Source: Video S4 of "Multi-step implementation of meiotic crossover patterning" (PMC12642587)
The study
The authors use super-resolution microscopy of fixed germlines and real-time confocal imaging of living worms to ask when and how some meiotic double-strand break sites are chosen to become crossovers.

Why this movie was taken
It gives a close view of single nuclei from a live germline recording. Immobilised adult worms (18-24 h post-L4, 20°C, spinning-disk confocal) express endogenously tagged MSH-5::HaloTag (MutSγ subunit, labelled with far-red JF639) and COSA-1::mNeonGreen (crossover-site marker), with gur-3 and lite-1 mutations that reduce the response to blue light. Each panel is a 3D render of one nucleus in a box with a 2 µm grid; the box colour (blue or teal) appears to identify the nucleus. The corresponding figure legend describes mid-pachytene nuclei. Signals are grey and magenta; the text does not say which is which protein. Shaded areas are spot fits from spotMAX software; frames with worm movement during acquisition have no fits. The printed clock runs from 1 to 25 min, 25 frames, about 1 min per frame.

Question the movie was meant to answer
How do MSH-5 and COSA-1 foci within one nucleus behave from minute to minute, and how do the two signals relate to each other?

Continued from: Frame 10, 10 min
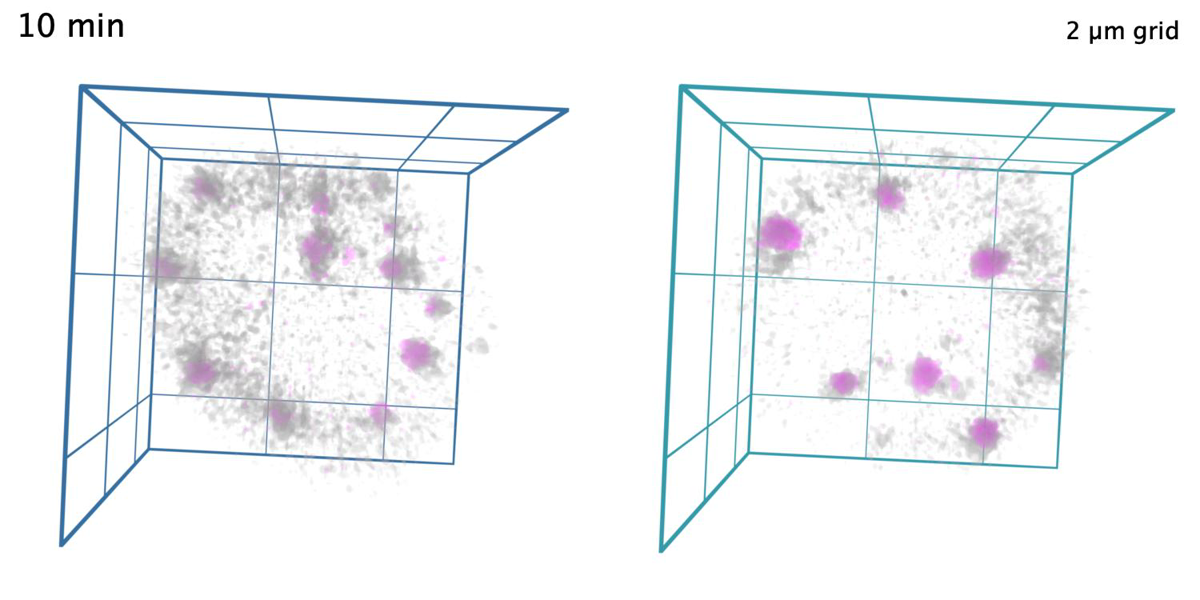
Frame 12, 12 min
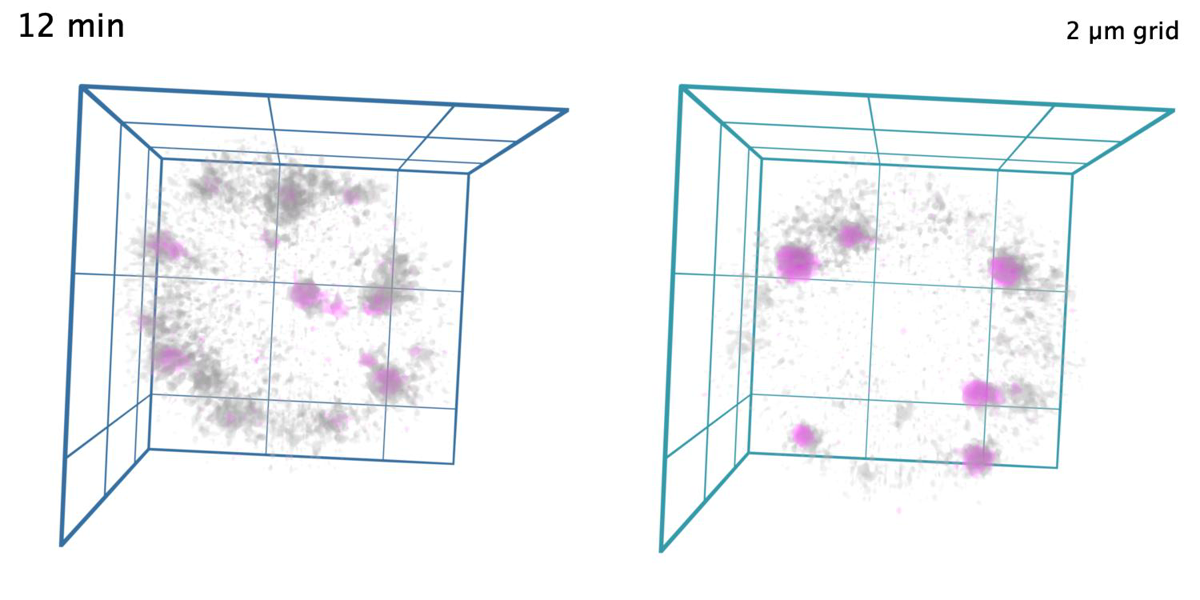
The teal-boxed nucleus rearranges its strong sites over two minutes without losing any. The two lower interior foci separate from about 1.4 to 3 µm, most of it in the first minute, while the top focus closes to about 1 µm from the left-hand one. These are projected distances, so a roll carrying near and far sites in opposite directions could explain much of this; independent chromosome movement remains possible. The faint companion stays about 0.5 µm from its bright lower neighbour, so the two are probably linked, perhaps on one chromosome pair.

The blue-boxed nucleus changes little at first, then turns clockwise: its right-hand and interior sites drop by roughly 0.5-0.7 µm and its lower sites shift left. Its upper sites barely move, so this is not a simple rigid turn. Several upper and lower compact foci weaken together at 12 min while their broader-marker clusters remain. This frame appears unfitted, so movement is likelier than coordinated COSA-1 loss. The interior site does not dim, and two small compact patches with little broader marker appear, one beside it and one beside the lower-right site, so compact signal does not always need a visible broader-marker partner.

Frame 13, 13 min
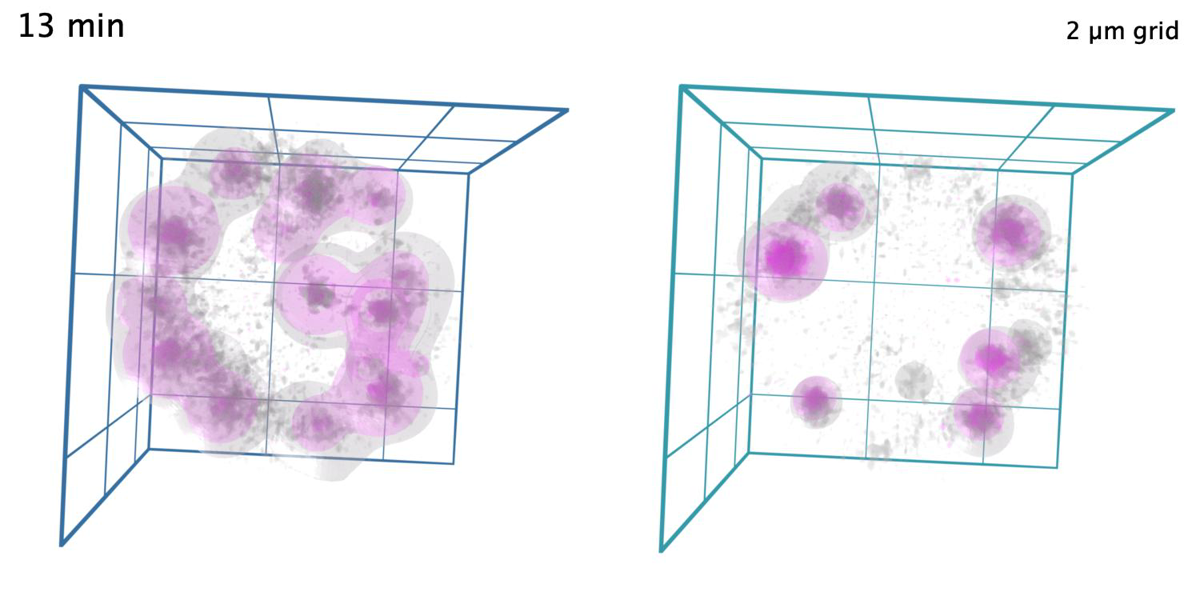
The two nuclei now move differently. In the blue-boxed nucleus the sites continue clockwise: upper ones shift right by about 0.4 µm, left-hand ones rise, right-hand ones drop slightly and lower ones move left. This is closer to a whole-nucleus turn than the uneven motion at 12 min. Most teal-boxed sites instead rise together by about 0.5-0.7 µm, while the left-hand site barely does, so nuclear displacement with some roll is likely.

The group dimming in the blue-boxed nucleus recovers, supporting movement as its cause, but its interior site goes the other way, losing roughly a third of its compact signal relative to its dense broader-marker cluster; it is still fitted for both markers. A right-hand cluster gains a distinct compact focus. If my marker guess holds, COSA-1 may be exchanging at sites retaining MSH-5, though fit shading hampers intensity comparison.

In the teal-boxed nucleus all six strong compact foci persist. The faint companion loses visible compact signal beside its neighbour, and both an interior cluster and the right-hand one are fitted for the broader marker alone, so MSH-5 probably occupies sites without detectable COSA-1.

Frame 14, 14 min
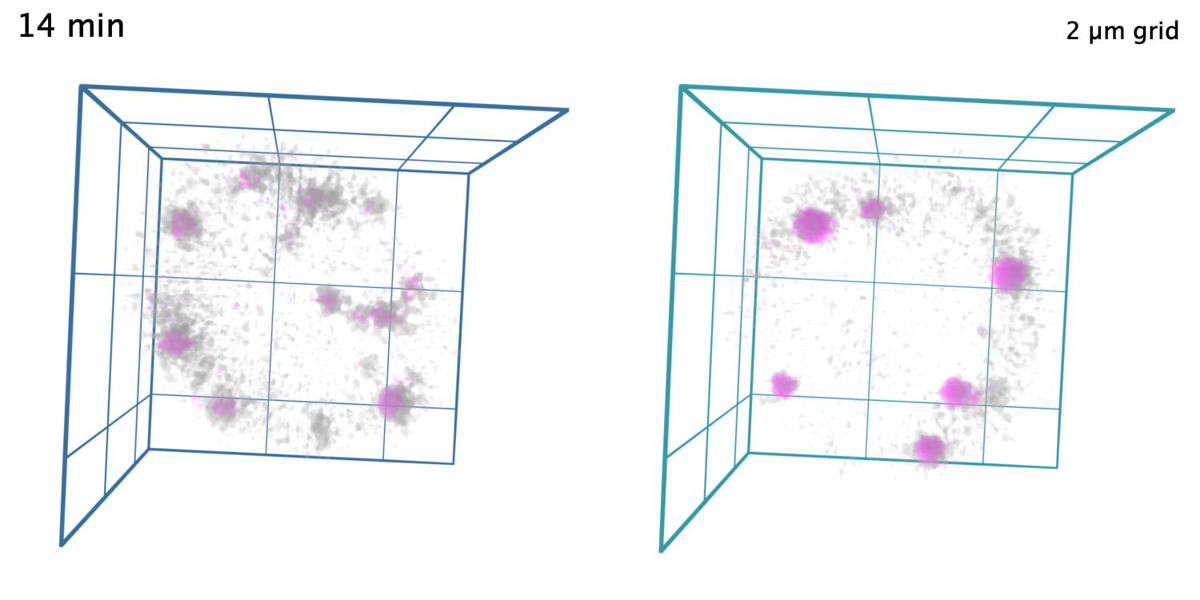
The teal-boxed nucleus turns clockwise as a unit, by roughly 15-30°. Its left-hand and top sites move right, the upper-right site drops, the lower-right pair moves down and left, and the lower-left site rises slightly. Shared motion around the rim fits a nuclear turn better than independent chromosome movement. The blue-boxed sites mostly shift 0.3 µm or less, so this turn is probably local to one nucleus.

All six strong compact foci survive the turn. The broader-marker cluster beside the lower-right pair moves with it, so the two are probably physically linked. The interior cluster without detectable compact signal disappears, but this unfitted frame was probably disturbed, so MSH-5 loss is uncertain.

In the blue-boxed nucleus the interior site keeps its weakened compact signal, little changed from 13 min, while the lower-middle site loses all visible compact signal but keeps the broader marker. If the compact marker is COSA-1, it may be exchanging at weak sites. Motion could also have hidden it.

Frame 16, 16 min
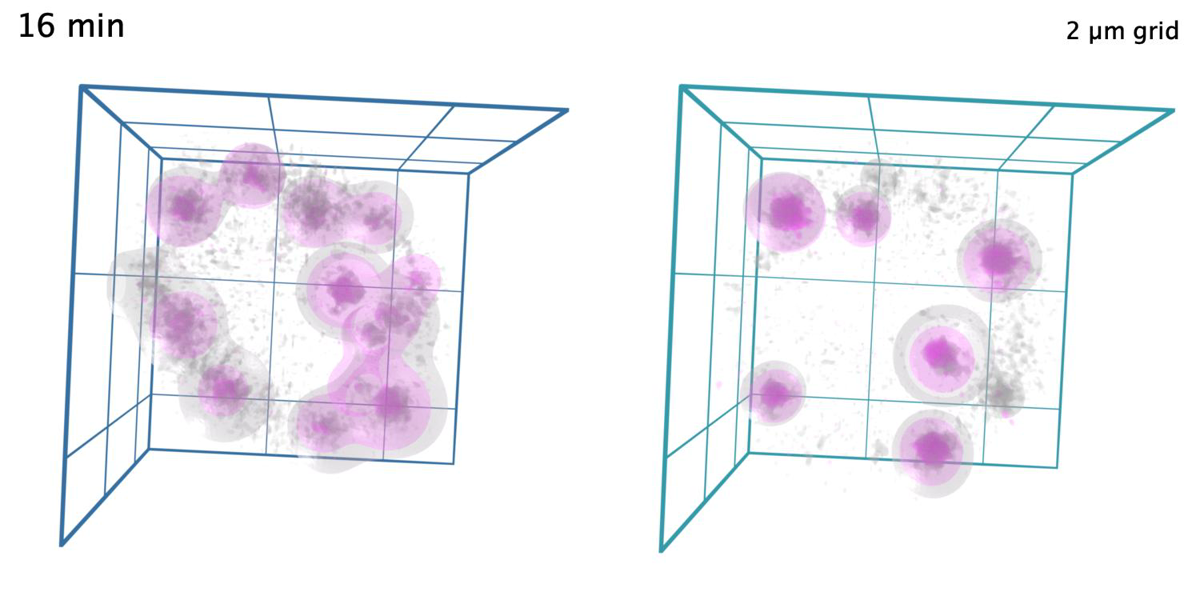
The two nuclei now differ clearly in how many sites hold compact marker. The teal-boxed nucleus keeps its six strong sites, and these are the only compact foci fitted there, as expected for one COSA-1 site per chromosome pair if my marker guess holds. The blue-boxed nucleus has about a dozen fitted foci, many of them weak. The teal-boxed nucleus may therefore be further along in crossover designation.

In the blue-boxed nucleus, the lower-middle site regains compact signal over two minutes, so its loss was brief, and the weakened interior site brightens again. A small focus appears inside the lower-right site at 15 min, then fades, though a fit remains. COSA-1 may be sampling weak sites, but depth or detection could also explain these changes.

The broader-marker haze has been draining in both nuclei, and by 15 min it is roughly 40% of its 1 min level while the compact foci stay about as bright. The study's wider germline recording shows the same fading in nuclei of every stage, so bleaching of the broader marker is likelier than loss of protein, and late disappearances of weak broader-marker clusters need caution.

The teal-boxed nucleus edges clockwise, then turns back by roughly 0.3-0.6 µm. Its lower-right inner site moves inward, leaving the neighbouring broader-marker cluster about 1.2 µm away instead of 0.6, which weakens the physical link I suggested at 14 min; a roll could separate them in projection.

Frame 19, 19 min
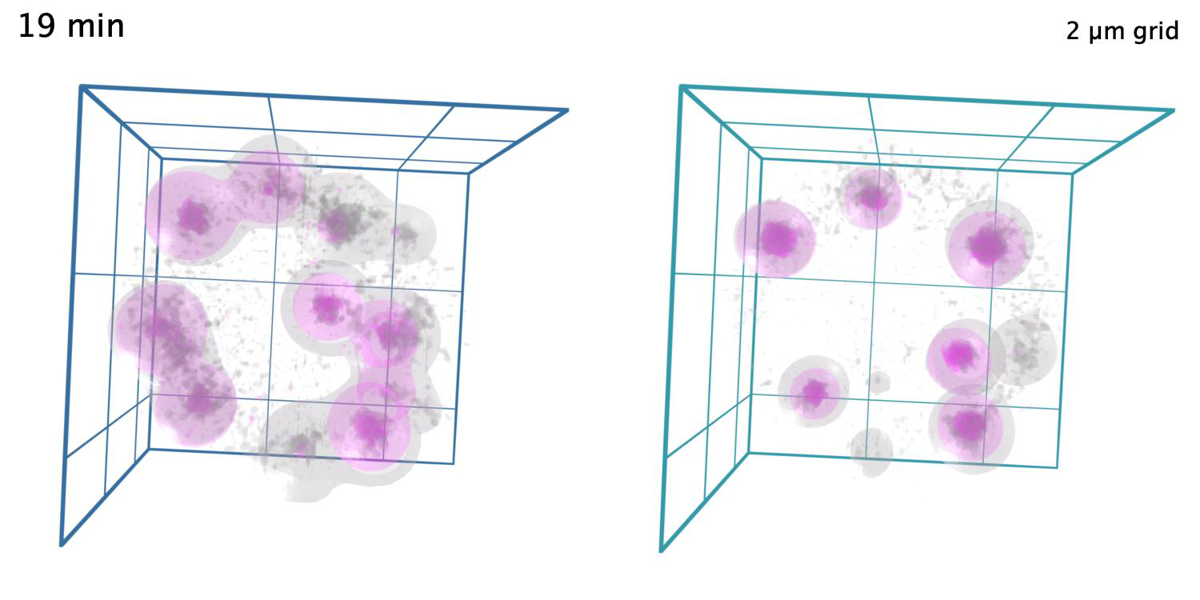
The blue-boxed nucleus trims its weaker compact sites, mostly in the last minute. At 17 min it still gains a small compact focus just inside the upper-middle site. The outer right-hand site loses its compact fit by 18 min, and the upper-middle, upper-right and lower-middle sites lose theirs by 19 min, leaving about eight. Broader-marker clusters remain at all four. If my marker guess holds, these sites keep MSH-5 while COSA-1 leaves. Small compact specks persist at the last three, though, so COSA-1 may only have fallen below the fitting threshold, and earlier losses reversed within minutes.

The teal-boxed nucleus keeps all six strong sites, but it is not entirely settled. At 18 min its right-hand broader-marker cluster holds a distinct compact core, absent at 17 min and gone again at 19 min, and never fitted in that time. If this is one site, COSA-1 may have visited it for about a minute, although nearby broader-marker clusters make its identity uncertain. This nucleus turns counterclockwise by 19 min: its left-hand site drops and its lower sites move right by about 0.5-0.7 µm. The blue-boxed nucleus turns modestly clockwise, which again favours forces on individual nuclei.

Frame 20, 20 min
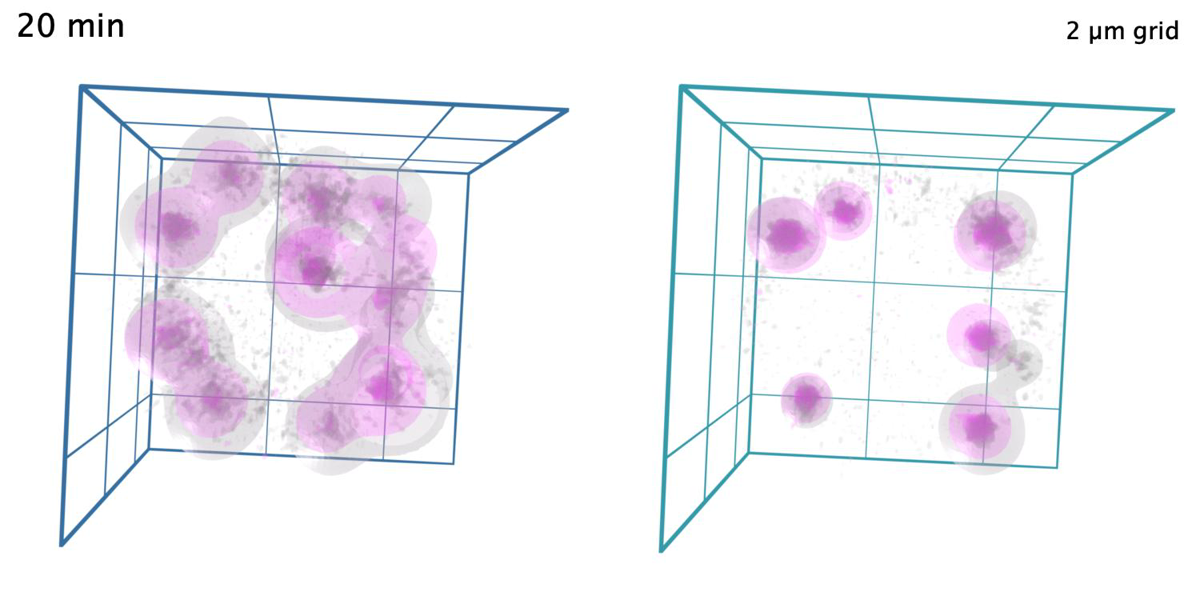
The blue-boxed nucleus regains compact fits at the upper-middle, upper-right and lower-middle sites, so the trimming I described at 19 min was not lasting. The upper-right speck becomes a clearer focus, and another fit appears near the outer right-hand site. If my marker guess holds, COSA-1 may be rebinding sites that kept MSH-5. At the lower-middle site the visible compact core also recovers, which suggests real return of signal; at the upper-middle site compact signal was still visible at 19 min, so crossing the fitting threshold is just as likely there. The nucleus also turns counterclockwise, its top sites moving left and its right-hand sites rising by up to roughly 0.8 µm. This makes matches among the crowded right-hand foci uncertain.

The teal-boxed nucleus keeps its six strong compact sites and no others. Its top site moves about 0.5 µm toward the left-hand one, and its right-hand inner site rises and moves outward, but its left-hand and lower-left sites do not follow a common turn, so roll or chromosome movement is likelier than the in-plane turn of its neighbour. Two small clusters fitted only for the broader marker vanish and a third shrinks. MSH-5 may be leaving sites without detectable COSA-1, but the general fading of this marker hides weak clusters, and one frame cannot establish loss.

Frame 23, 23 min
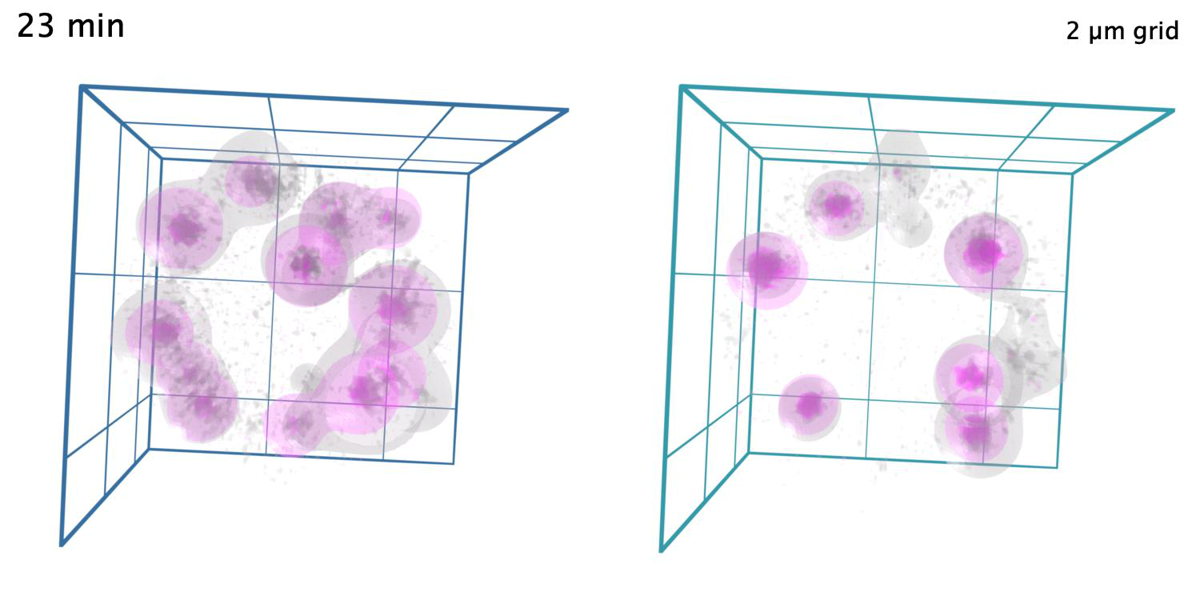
The two nuclei turn in opposite directions in the last minute: the blue-boxed one clockwise, its top-left site moving right and its lower-middle site left by roughly 0.5-0.6 µm, and the teal-boxed one counterclockwise. This again favours forces on individual nuclei. The teal-boxed nucleus keeps its six strong compact sites, but its lower-right pair closes steadily from about 1.4 to 0.9 µm while the left and top sites separate, through roll or chromosome movement. At 21 min the inner site of that pair has no compact fit although its compact core stays bright, so a missing fit does not by itself mean that protein has left. Broader-marker-only clusters reappear near the top and enlarge on the right, so the MSH-5 loss I suggested at 20 min was probably a detection dip or changing depth. The right-hand cluster shows a little compact signal at 22 min.

In the blue-boxed nucleus, the lower-left site loses its compact fit for one minute, keeps the broader marker and some compact signal, then recovers. A weak compact focus just above it, only hinted at 20 min, becomes distinct and persists for three frames. If my marker guess holds, COSA-1 may have joined an MSH-5 cluster there, though rotation could have separated overlapping foci. The extra outer right-hand fit at 20 min does not last.

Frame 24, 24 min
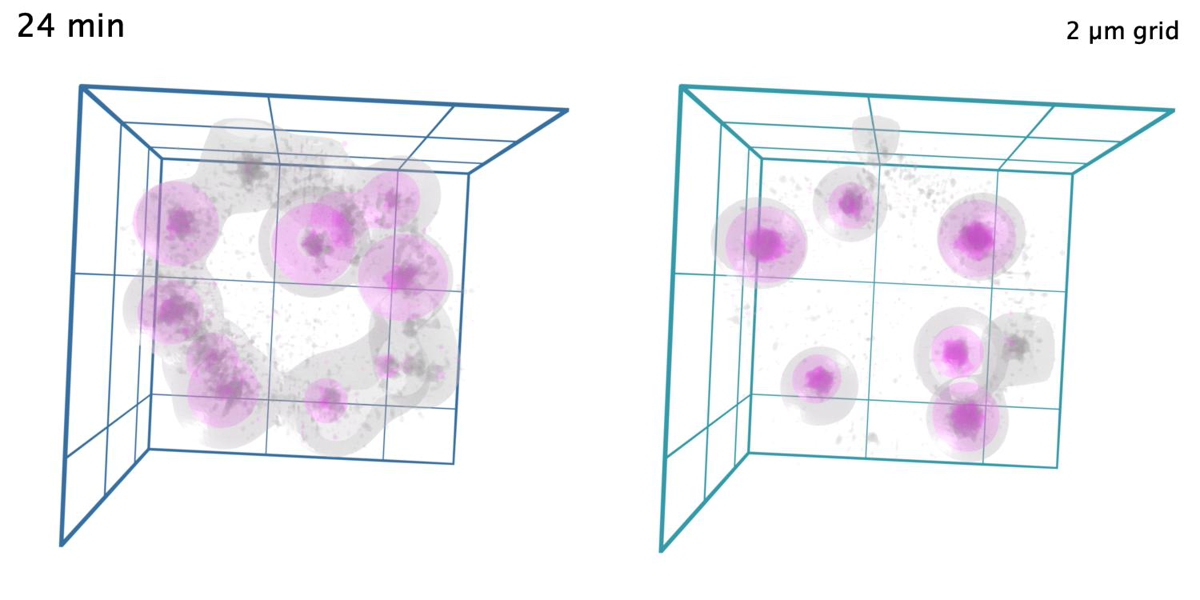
Two sites in the blue-boxed nucleus lose much of their compact marker while the broader marker stays. The top site, fitted for both markers at 23 min, is now a dense broader-marker cluster without visible compact signal. The lower-right site shrinks from a strong focus to a small one, and its outer neighbour keeps broader-marker clusters with only specks of compact signal. If my marker guess holds, COSA-1 may be leaving sites that retain MSH-5. The lower-right drop weakens my suggestion that strong sites stay occupied, but its crowded foci also moved, so overlap or depth changes could contribute. Earlier losses often reversed.

Most sites in both nuclei rise together by roughly 0.2-0.5 µm, so tissue or worm movement probably carries them; the blue-boxed nucleus also turns counterclockwise, its lower sites moving right.

The teal-boxed nucleus keeps its six strong compact sites. Its lower-right pair stops closing, and one of its upper broader-marker-only fits disappears, which may be only another detection dip.

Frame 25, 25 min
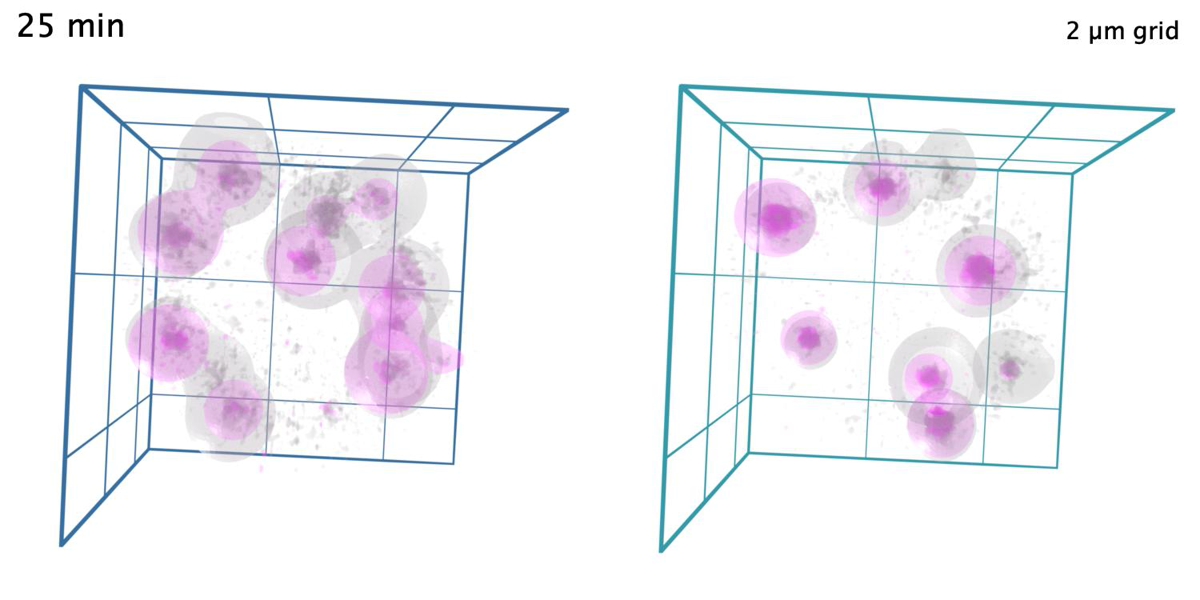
The blue-boxed nucleus again redistributes its compact marker among weaker sites. The top site is refitted for both markers and the lower-right group brightens, so the losses at 24 min were brief, as if COSA-1 had rebound sites that kept MSH-5, if my marker guess holds. The lower-middle site meanwhile shrinks to a speck and loses both fits, and the weak focus above the lower-left site loses its compact fit. The lower-middle focus could instead have moved about 1 µm into the crowded lower-right group, so exchange there is uncertain.

The teal-boxed nucleus turns clockwise nearly as a unit, by about 0.4-0.7 µm, while the left-hand blue-boxed sites drop as if turning the other way, again favouring forces on individual nuclei.

All six strong teal-boxed compact sites have lasted the movie, apart from the inner upper-left one's dip at 4 min. The right-hand broader-marker cluster again holds a small unfitted compact core, as at 18 min, possibly brief COSA-1 binding, so exclusivity to six sites is not absolute.

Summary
During pachytene, paired chromosomes carry many candidate repair sites; MSH-5 and faint COSA-1 mark many of them before both concentrate at six (PMC9173770). The two nuclei handle these sites differently. In the teal-boxed nucleus, six strong compact foci can be followed through the movie, one of them dipping to a trace in the disturbed 4 min frame. Six matches one site per chromosome pair, so designation there looks nearly complete, although a seventh, weaker site comes and goes and no late change of state was seen. The blue-boxed nucleus fluctuates between roughly eight and a dozen or so fitted compact foci. Its weaker sites lose and regain compact signal within minutes, for example the lower-middle site at 18-20 min and the top site at 23-25 min, while broader-marker clusters usually remain. It may be at an earlier stage. Both nuclei repeatedly turn and reverse, sometimes in opposite directions, while chromosomes also seem to shift relative to one another. Strong sites survive this motion.

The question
The movie answers partly. The strongest compact foci nearly always coincide with the broader marker and persist for many minutes (teal-boxed nucleus, 6, 10, 19 and 25 min). The broader marker also forms clusters with little or no compact partner (right-hand teal-boxed cluster, 17 and 19 min), and weak compact signals come and go beside such clusters. If the compact marker is COSA-1, MSH-5 occupies more sites and COSA-1 is stable at only some. The markers are not labelled, but the study's wider germline recording, where the compact signal builds up at about six bright sites in later nuclei, supports this reading. Fits alone are not proof of binding: at 21 min a strong teal-boxed site lost its compact fit while its core stayed bright. Worm movement, nuclear rotation, fitting thresholds and one-minute sampling prevent firm claims of binding or departure, and no site is followed through to a final crossover.

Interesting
1. The teal-boxed nucleus has a right-hand broader-marker cluster beside its six strong sites whose compact core flickers: present from 6 to 12 min (fitted at 8 min), almost absent at 13-17 min, present at 18, gone at 19 and back at 25 min. An unresolved candidate may still sample COSA-1. Confidence is low to moderate, because rotation makes its identity uncertain. Faster imaging with chromosome labels, plus COSA-1 FRAP, could test it.

2. Neighbouring nuclei turn in opposite directions (10 and 23 min), and nuclei in the wider germline recording also turn independently, so forces probably act on each nucleus separately. Confidence is moderate for the opposed motion, assuming the boxes share an orientation, and low for dynein as the cause, since dynein-driven chromosome movement normally abates after synapsis (PMC10337908). Tracking envelope and chromosome markers with and without dynein or SUN-1/ZYG-12 function would test this.

3. The diffuse broader-marker haze falls to roughly 40% of its starting level by 15 min, while compact foci keep their brightness. The same fading across the wider germline recording makes bleaching the likeliest cause, though display scaling is unknown and a shrinking unbound pool is not excluded. It also means weak broader-marker clusters become harder to see late on. Raw intensities, bleaching controls and FRAP would distinguish these.

